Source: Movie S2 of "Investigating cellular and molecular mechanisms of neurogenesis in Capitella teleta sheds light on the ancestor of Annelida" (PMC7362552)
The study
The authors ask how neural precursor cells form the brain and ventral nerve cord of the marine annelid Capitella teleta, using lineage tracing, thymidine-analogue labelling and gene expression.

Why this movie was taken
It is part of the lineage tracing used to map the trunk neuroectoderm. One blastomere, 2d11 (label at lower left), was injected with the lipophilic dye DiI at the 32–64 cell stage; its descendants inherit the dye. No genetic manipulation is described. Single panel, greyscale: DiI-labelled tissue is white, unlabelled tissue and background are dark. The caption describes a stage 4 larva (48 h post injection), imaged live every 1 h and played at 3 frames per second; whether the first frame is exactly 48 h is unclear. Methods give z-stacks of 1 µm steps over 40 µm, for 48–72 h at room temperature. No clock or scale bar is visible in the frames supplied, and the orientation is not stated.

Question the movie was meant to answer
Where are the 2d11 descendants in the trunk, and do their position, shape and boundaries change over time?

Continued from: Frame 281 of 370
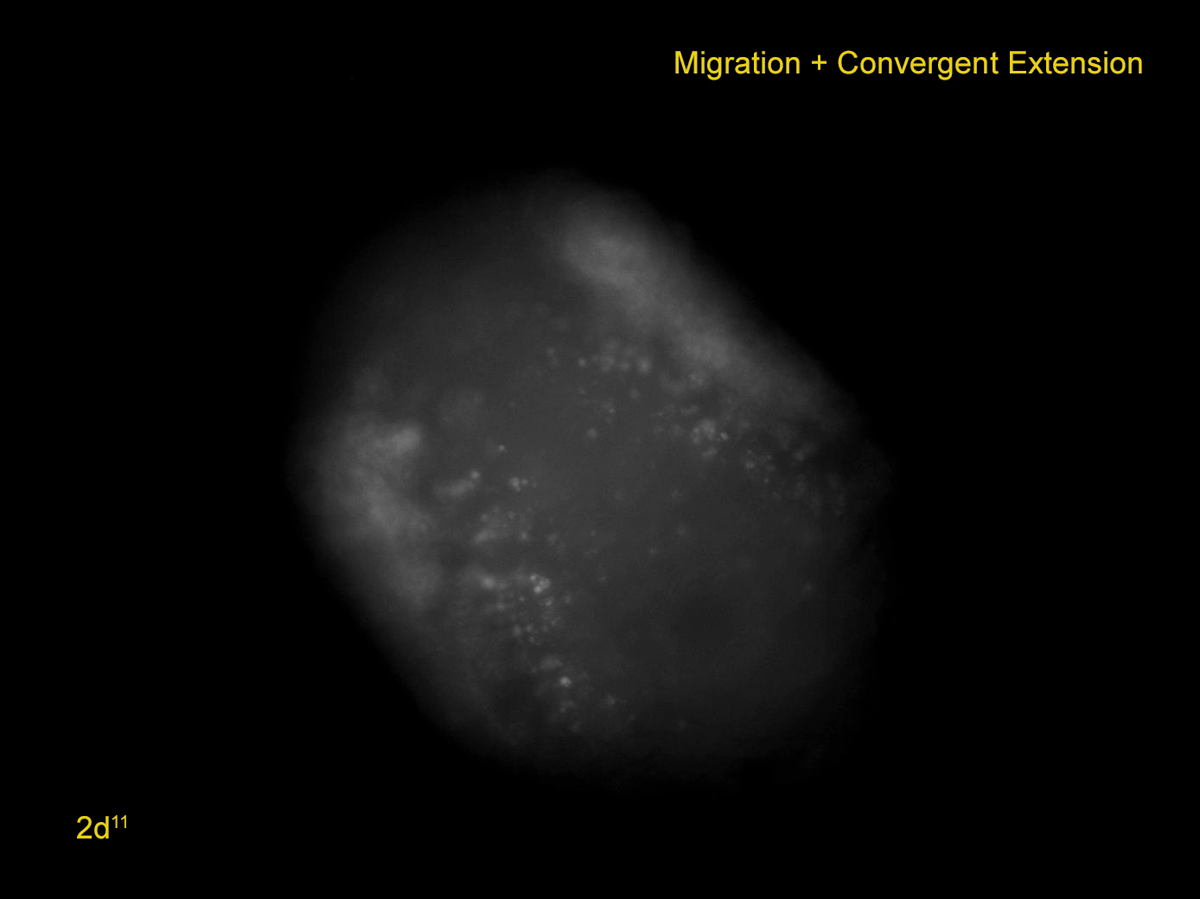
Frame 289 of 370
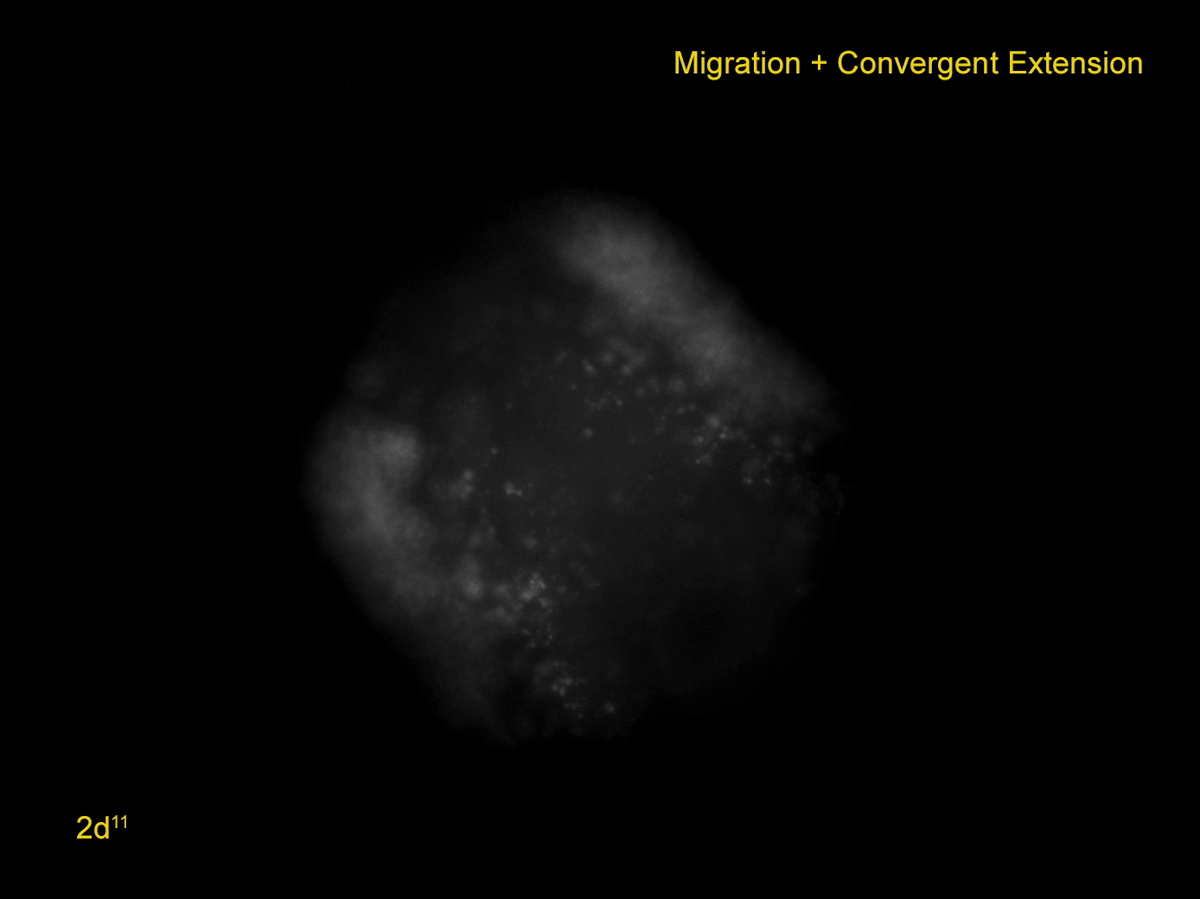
The 2d11 clone still shows no coordinated movement toward the ventral midline. On the flank with the rounded body, the cluster nearest the midline keeps its place, while three neighbouring landmarks toward the earlier-narrowed end shift together by about one percent of the body width, away from the midline. The lone spot ahead of the opposite margin shifts slightly in the same overall direction, which for that flank is inward, while the cluster farther along it stays nearly fixed. Convergence would move the two halves toward each other, so a slight roll of the larva or local tissue movement is likelier.

Lateral labelled tissue changes more in appearance: an elongated patch becomes compact and broad soft patches replace some grains, and the rounded body blends further into the band. Labelled cells may be changing shape or depth, but focus would do the same. The gap's faint grains fade with overall signal, so they are not evidence that cells left. The bands do not clearly lengthen, leaving extension unsupported.

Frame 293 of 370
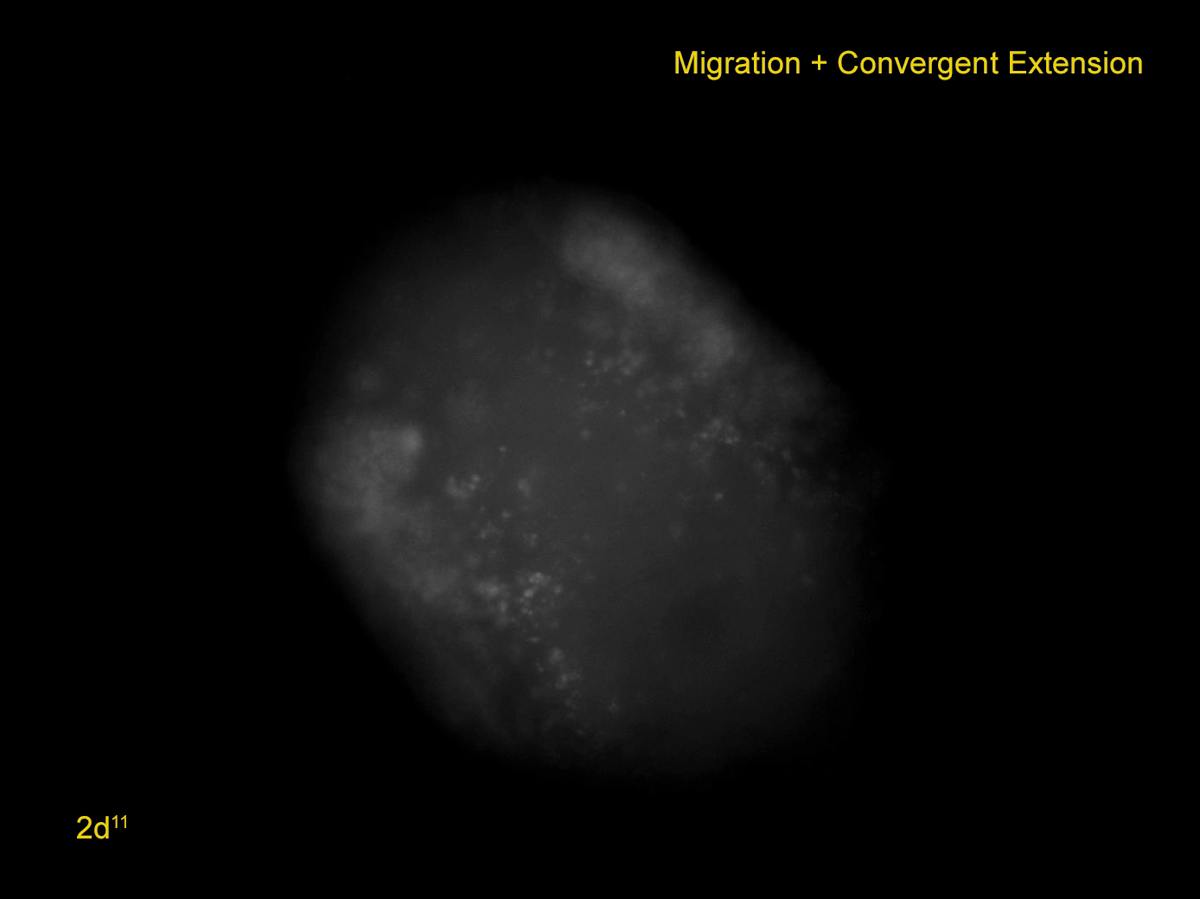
The 2d11 clone moves locally toward the ventral midline on one flank, but not as two converging halves. On the grainier flank, the three landmarks that last shifted outward now move inward together by about two percent of the body width, while the large cluster farther along holds its place. Because this roughly reverses the earlier shift, the tissue is probably flexing or tilting slightly back and forth. On the opposite flank, the lone spot and the main cluster hardly move. Movement confined to one region makes the simple whole-larva roll I favoured less convincing.

A small spot now appears in the gap ahead of the less grainy margin, but no path connects it to that margin. It could be a labelled cell or fragment revealed by focus or brightening.

The outer bands become patchier and one looks shorter even as the body glow returns. Uneven depth of labelled ectoderm is likelier than cell loss, and the bands still show no lengthening that would support convergent extension.

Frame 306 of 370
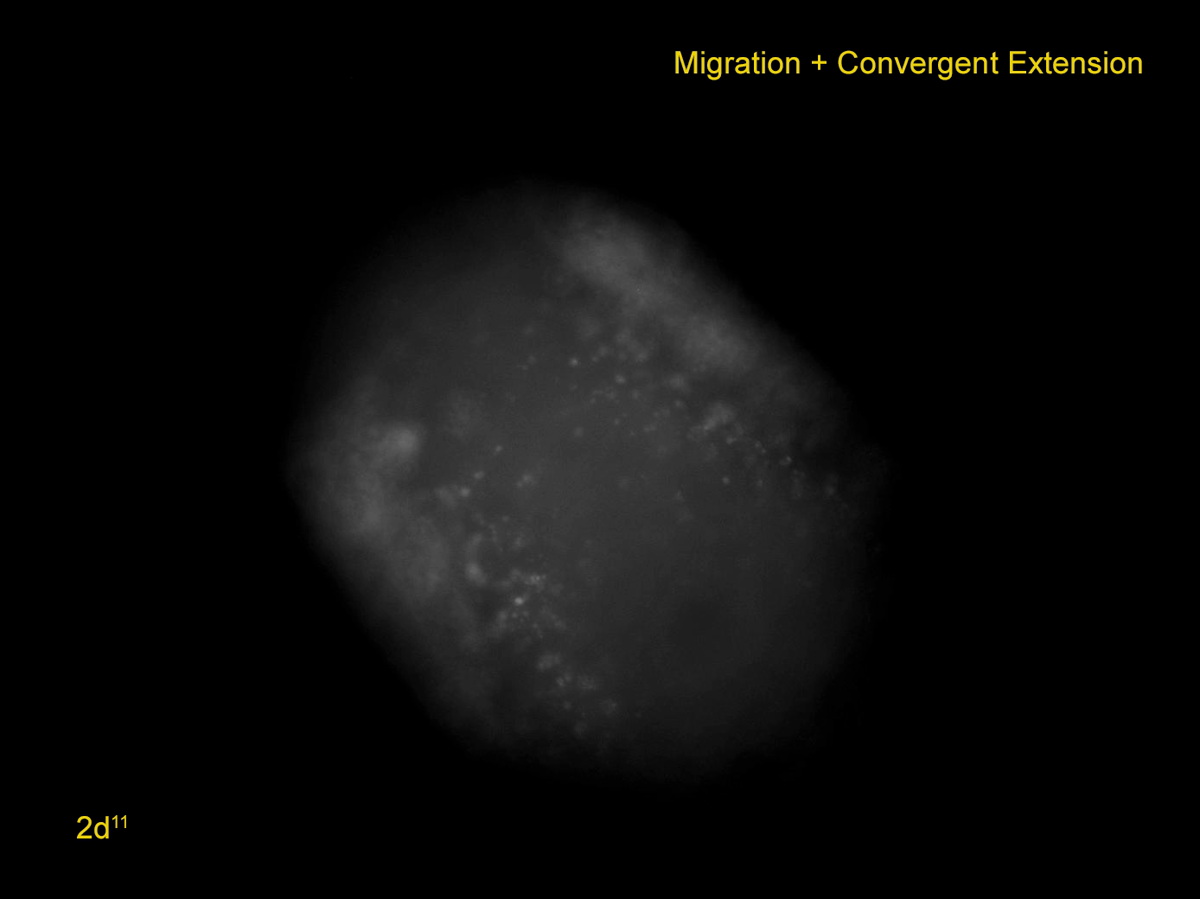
The 2d11 clone's two flanks still do not close on the ventral midline; part of one margin even moves slightly away from it. On the less grainy flank, the main cluster and the lone spot ahead of it both shift toward the earlier-narrowed end by between one and two percent of the body width. The cluster also moves outward by a little over one percent, but the spot does not: it creeps slightly inward. The grainier flank's largest cluster stays put, and its neighbouring landmarks wobble without a sustained inward trend, so slow body-wall flexing or tilt is likelier than directed migration of the whole margin.

Near that end of the less grainy flank, a compact row breaks into more widely spaced grains. Labelled cells could be separating as neighbours intercalate, but new grains coming into focus would look the same. A crescent also sharpens lateral to the stable cluster, perhaps the edge of a labelled cell; its origin cannot be traced.

The outer bands look more continuous again, so their patchiness was probably optical. Neither clearly lengthens, leaving convergent extension unsupported.

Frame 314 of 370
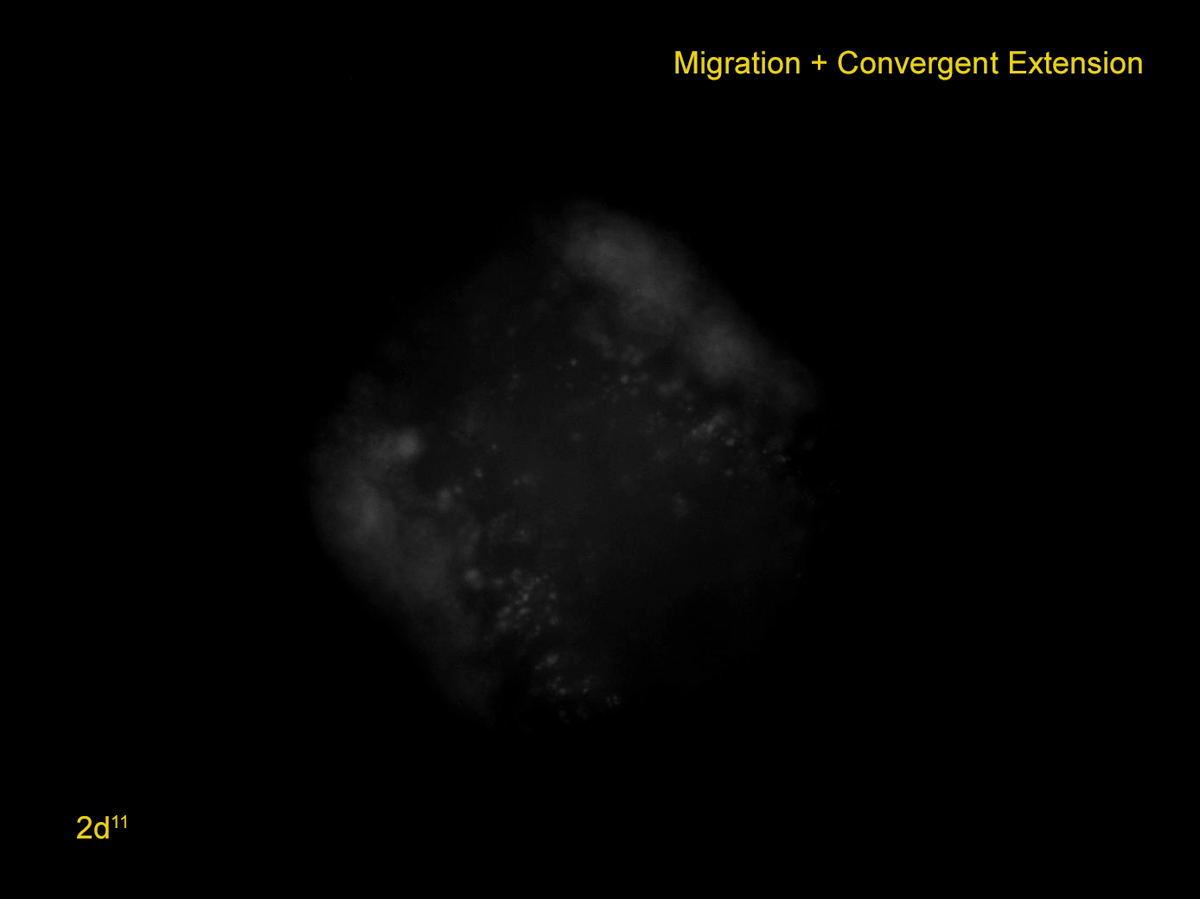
The 2d11 clone keeps its medial cells in place while their internal texture sharpens, which fits settled tissue better than migration. On the grainier flank, the largest cluster resolves into many small points within nearly the same footprint, and its neighbours and the rounded body shift by only about one percent of the body width or less. So many points packed into one stable patch probably include DiI-filled vesicles inside a few cells, so grains should not be counted as cells.

On the less grainy flank, the main cluster and the lone spot ahead of it both move inward, but only by about one percent of the body width, and matched grains around them shift similarly. For the cluster this partly undoes its earlier outward shift. The grains on the other flank do not move inward to meet them, so small local flexing or tilt fits better than two halves converging.

The crescent loses its arc but keeps the spot at one end, so my suggestion that it marked a cell edge is weaker. The bands look shorter and the body smaller as signal and glow fall, which is not evidence of contraction; convergent extension remains unsupported.

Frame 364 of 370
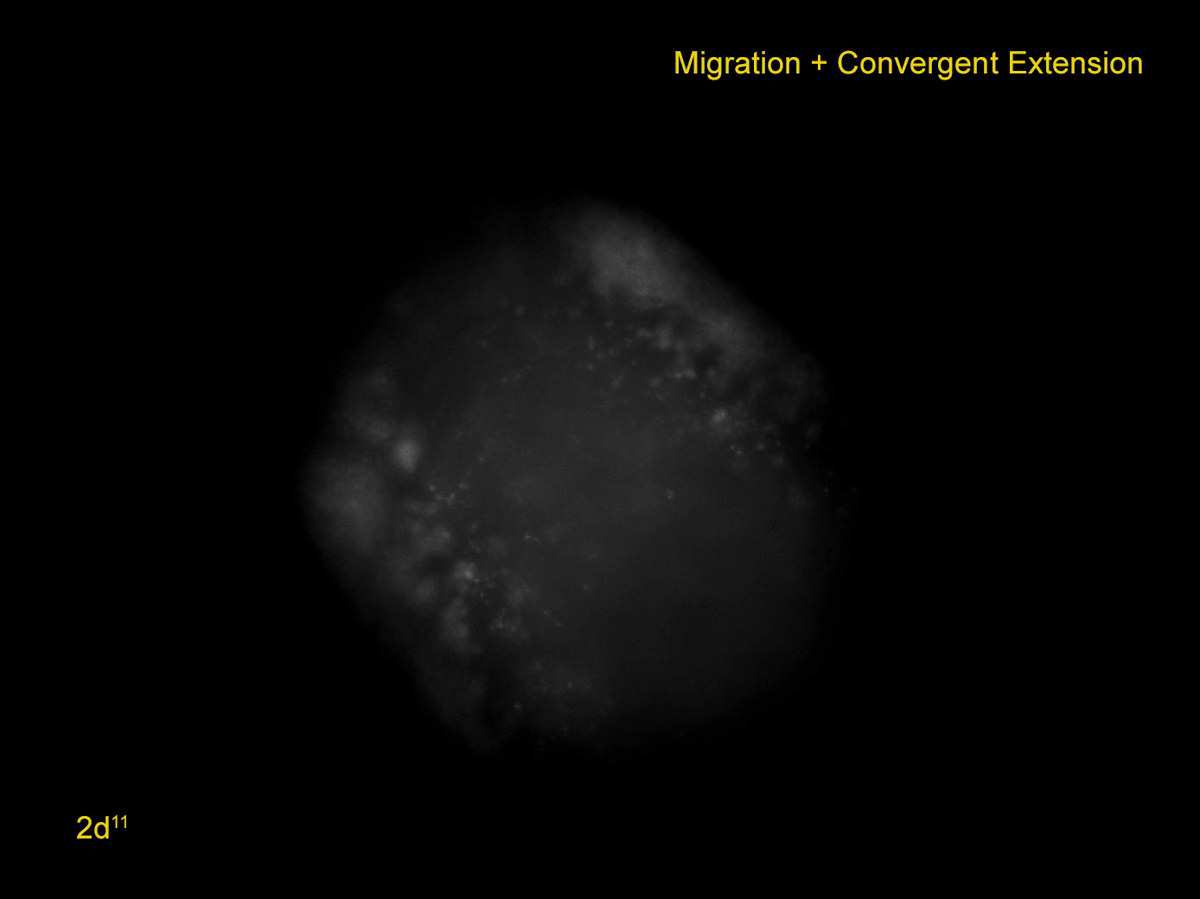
The 2d11 clone ends this interval with its two halves still apart, and labelled tissue beside the ventral midline thins rather than advances. On the grainier flank, the largest cluster and the one at the far end gradually lose their points, leaving a few grains and soft haze, while broad rounded patches emerge lateral to them. The bright spot between these zones stays fixed and gains points. Labelled cells could be moving inward beneath the surface, as neural precursors do, but fading in place fits a small tilt or focus change better, with the patches probably slightly defocused cells.

On the opposite flank, the main cluster shifts outward early by about two percent of the body width, becomes compact, and then holds. The lone spot ahead of it stays within about two percent of the body width of its place, without a sustained drift, and is very faint by the end. Its earlier slow inward movement has therefore stalled.

The rounded body stands apart from its band again, so it is probably a persistent labelled cell or small group. The returning glow restores the body outline, confirming that its earlier shrinkage was mostly optical.

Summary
In *Capitella*, 2d descendants are known to form most trunk ectoderm, the ventral nerve cord and the midline ciliary band called the neurotroch, but not the foregut (PMC2949861). DiI marks 2d11 ancestry here, not neural identity. The 370 frames hold only 59 different images, each repeated several times, so at the stated hourly steps they span about 58 hours, within the stated 48–72 hours.

The clone begins as two coherent sheets flanking an unlabelled midline (frame 1). Over about the first five hours (frames 1–31) both flanks lengthen by 13–16% and the mid-trunk gap narrows by up to about a third. By frame 51 the gap is roughly half its starting width and one end of the trunk has narrowed, while the flanks have shortened again. The narrowing eases only slightly by frame 76. By frame 106 the medial sheet is granular. From then to frame 364 the halves stay apart, and most landmarks wobble by a few percent of body width, though one spot drifts inward. Exposure and focus change repeatedly, causing much of the change in glow, grains and outline.

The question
Partly answered. Position is clear: 2d11 descendants occupy both flanks, as lateral bands with medial domains beside a largely unlabelled midline (frames 1, 106, 193, 364). A dark round spot on that midline near the loose-cell end, probably the mouth, supports a ventral view with that end anterior (frames 76–364, when glow allows). A dorsal connection remains unproven. Shape and boundaries change: both inner edges advance early (frames 1–51), most at mid-trunk, then smooth margins become grainy and interrupted. After frame 51 no sustained advance of either margin is resolved, and the halves never meet. Narrowing with lengthening, the geometry of convergent extension, is seen early, before the movie uses that label; during the labelled phases the flanks do not lengthen. Intercalation itself is never resolved, and tilt could contribute.

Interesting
First, the clone converges while its flanks lengthen, and then the flanks shorten although the gap keeps closing (frames 1–51). I am fairly confident of the measurements, not of the cause: intercalation, bending and contraction could all take part. Membrane-labelled volumetric imaging, with and without a muscle relaxant, would separate them.

Second, the coherent medial sheet becomes scattered grains (clear by frames 76–106), and this persists. Labelled cells may be mixing with unlabelled neighbours or ingressing, or DiI may be collecting in vesicles. One spot ahead of the less grainy margin drifts inward by about 7% of the body width between frames 193 and 314, roughly 19 hours, then stalls, while its neighbours mostly do not follow. A nuclear reporter with a membrane marker, imaged in full depth, would show whether such spots are migrating cells.

Third, a compact rounded body appears abruptly beside the grainier flank's band by frame 218, blends in by frame 289, and stands apart again at frame 364; a softer one lies nearer the midline from about frame 118. They are probably labelled cells or small groups, perhaps differentiating epidermal or sensory cells; that identity is a guess. Staining for neural, ciliary and gland markers would test it.

